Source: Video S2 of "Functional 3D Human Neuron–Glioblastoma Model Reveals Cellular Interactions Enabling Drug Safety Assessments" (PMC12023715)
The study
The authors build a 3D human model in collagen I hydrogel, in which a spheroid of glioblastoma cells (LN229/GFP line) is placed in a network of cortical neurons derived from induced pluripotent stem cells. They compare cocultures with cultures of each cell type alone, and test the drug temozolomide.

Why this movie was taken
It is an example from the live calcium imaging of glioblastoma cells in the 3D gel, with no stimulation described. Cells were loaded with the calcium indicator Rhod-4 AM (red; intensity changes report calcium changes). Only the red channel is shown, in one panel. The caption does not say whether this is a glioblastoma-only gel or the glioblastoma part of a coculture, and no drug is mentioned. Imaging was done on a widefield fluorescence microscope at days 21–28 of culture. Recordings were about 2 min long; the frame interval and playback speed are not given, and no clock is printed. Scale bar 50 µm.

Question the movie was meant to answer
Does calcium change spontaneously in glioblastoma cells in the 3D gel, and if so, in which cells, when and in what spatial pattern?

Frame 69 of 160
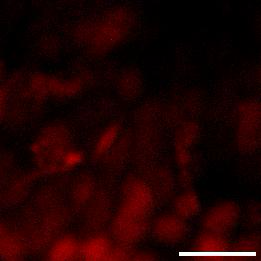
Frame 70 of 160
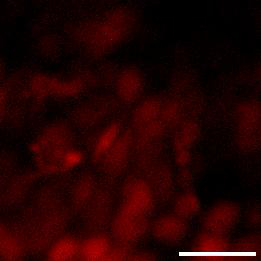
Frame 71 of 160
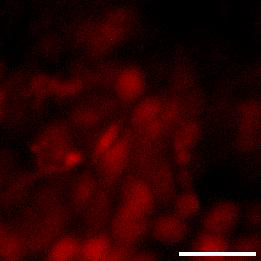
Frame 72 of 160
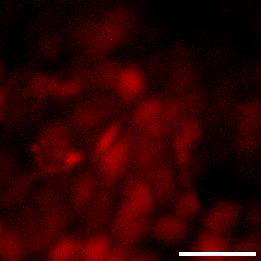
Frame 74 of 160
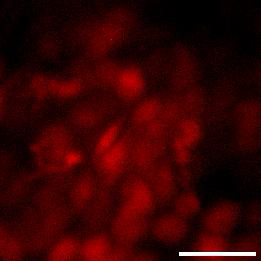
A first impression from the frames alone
A small punctate body is lost for good just before a ring of neighbours raises calcium. Seen: the 4–5 µm body is visible through frame 64 and was noted as steady to 66, weakening at 67 and gone by 68. By 69–71 the spindle, its flank cell, the separate rounded cell and the pair toward the strand all brighten around that point. The spot remains empty to frame 160. Known: lysis of one astrocyte can trigger calcium release in its neighbours. Inference: a fragment, bleb or tiny dying cell burst and released a diffusible signal. If so, an apparently spontaneous tumour network event would be a debris- or death-triggered wave, and such events could be miscounted as network activity. This is a single case, so coincidence is possible.

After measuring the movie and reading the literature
Tiny body vanishes where a tumour wave starts
In one recording of brain-tumour cells in gel, a tiny fluorescent body disappears for good just as a circular calcium wave starts from the same spot, which suggests, but does not prove, that something bursting there set off the "spontaneous" wave.

This rests on one body, one wave and one movie. The tests that would show cause (repetition, membrane dye, ATP sensor, purinergic blockers, z-stack, light dose) cannot be run here.

Glioma calcium waves are usually read as traffic within a connected tumour network, and the paper captions this movie that way. The pixels show that this wave had a visible point of origin, and that something was lost there.

For 66 frames a body roughly 4 µm across sits beyond the tip of a spindle-shaped cell. Its contrast is stable (24.1±2.1 grey levels), then falls to 21.0 at frame 67, 8.0 at 68 and 1.6 at 69, and never returns. Neighbours did not merely hide it: the fade begins while its surround is dark, and the place stays empty after the surround recovers. Neither it nor the field jumped. It is the only one of 80 puncta essentially lost.

Timing is close. Half the contrast is gone by frame 67.3. None of 31 cell-scale peaks crosses threshold before 68.15, and 9 of 31 are clearly up at 69. One result counts against strict precedence: the area of the pair, about 13 µm away, is already slightly raised at 67, the frame in which the fade starts. At this frame rate loss and first response are nearly simultaneous.

From there a roughly circular front sweeps the field. Most pixel fits put its origin 1–3 µm from the body, cell-level fits 6–9 µm, and the lowest threshold 12–14 µm. Off-centre windows agree. The front slows and weakens with distance, as expected of a substance spreading from a point, but the fits do not separate diffusion from constant speed.

The observation is therefore confirmed; the interpretation is only partly supported. Rupture with release of an agonist such as ATP is the best explanation. A cell dying outside the focal plane, with the body as its tip, would look much the same, and light damage could be the reason. Coincidence is unlikely, but that estimate is post hoc. The one other calcium movie, a neuron, shows no wave and no lost punctum.

Fig. 4 plots traces and pooled parameters only, and the ROI filter would tend to exclude so small a body. Waves from touched astrocytes and injured cancer cells are well known, and dying cells have been proposed to start retinal waves. What is left as new is a single unprovoked example in 3D glioblastoma: a new case of a known kind, and a reason to check wave origins for cell damage.

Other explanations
1. Shared upstream cause (about 22%): an unseen out-of-focus cell died or activated there, and the spot is its process tip or bleb emptying as a consequence. For: widefield; cell-level origin 6–9 µm from the spot; the pair's area and the fade begin in the same frame. Against: 0 of 31 peaks precede the half-loss. Not separable without z.
2. Light-induced lysis (a version of the main reading): general brightening before the event would fit, but no light dose is given. Not excluded.
3. The body moved out of focus or was pushed away (about 6%): no centroid drift before fading and no field jump, but a fast z-shift cannot be excluded.
4. Network wave by gap junctions with coincidental debris loss (about 10%): against it, the near-circular spread and coincidence of the only lost punctum in place and time. Gap junctions may still help the spread.
5. Masking by brighter neighbours, compression or splice (<3%): loss begins before the surround brightens and persists after it recovers; no duplicated or discontinuous frames.
6. Illumination flash or focus jump (<2%): onset is graded with distance.

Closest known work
Nearest paper opened, PMC5640625 (passages): touching one cultured astrocyte gives a wave with a fast gap-junction part (22.6 µm/s) and slower ATP-diffusion part (9.3 µm/s). Same: a wave spreading from one point through glial-type cells. Differs: imposed stimulus, cultured normal astrocytes, no spontaneous loss of a body. LEFT AS NEW: an unprovoked wave in 3D glioblastoma cells whose origin coincides with the permanent loss of a ~4 µm body, n = 1.
PMC12023715 (source, opened): calls it network propagation; no initiating event.
PMC2857883 (opened, passages): scraped A549/PC3 cancer cells release ATP and drive waves; A549 waves unaffected by a gap-junction blocker. Differs: deliberate injury, epithelial.
PMC13738708 (preprint, opened, short text only): laser injury of one endothelial cell gives a slowing wavefront consistent with ATP diffusion. Differs: imposed injury, cell type.
PMC13609470 (opened, passages): proposes dying retinal ganglion cells start spontaneous waves through PANX1. Same idea of death starting "spontaneous" waves; differs in tissue, and no burst at a wave origin in the passages read.
PMC12153901 (opened, passages; review): no debris rupture in the passages returned.
PMC2955562 (abstract only): ATP raises calcium in U87 glioma cells.
From memory, not opened, a lead only: point-source burst ATP release in astrocytes (Arcuino and colleagues, 2002), perhaps the closest precedent.

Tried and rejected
Duplicate or spliced frames: none. Drift or focus jump at 66–68: none. Masking by brighter surround: rejected. Pull of the origin fit toward the image centre, close to the spot: rejected with nine sub-windows. Strict precedence over every responder: NOT established; 0 of 31 peaks precede the half-loss, but the pair's area rises in the same frame. Low-threshold (5 grey) fit puts the origin 12–14 µm away; it is the threshold most exposed to pre-event drift, but it counts against exact coincidence. The frame-68 rise centroid is 18 µm below the spot, where cells were already slowly brightening; by 69–71 it is within about 3.5 µm. Specific pre-burst brightening: rejected. Dye puff: not seen. Diffusion law: not distinguished from constant speed.

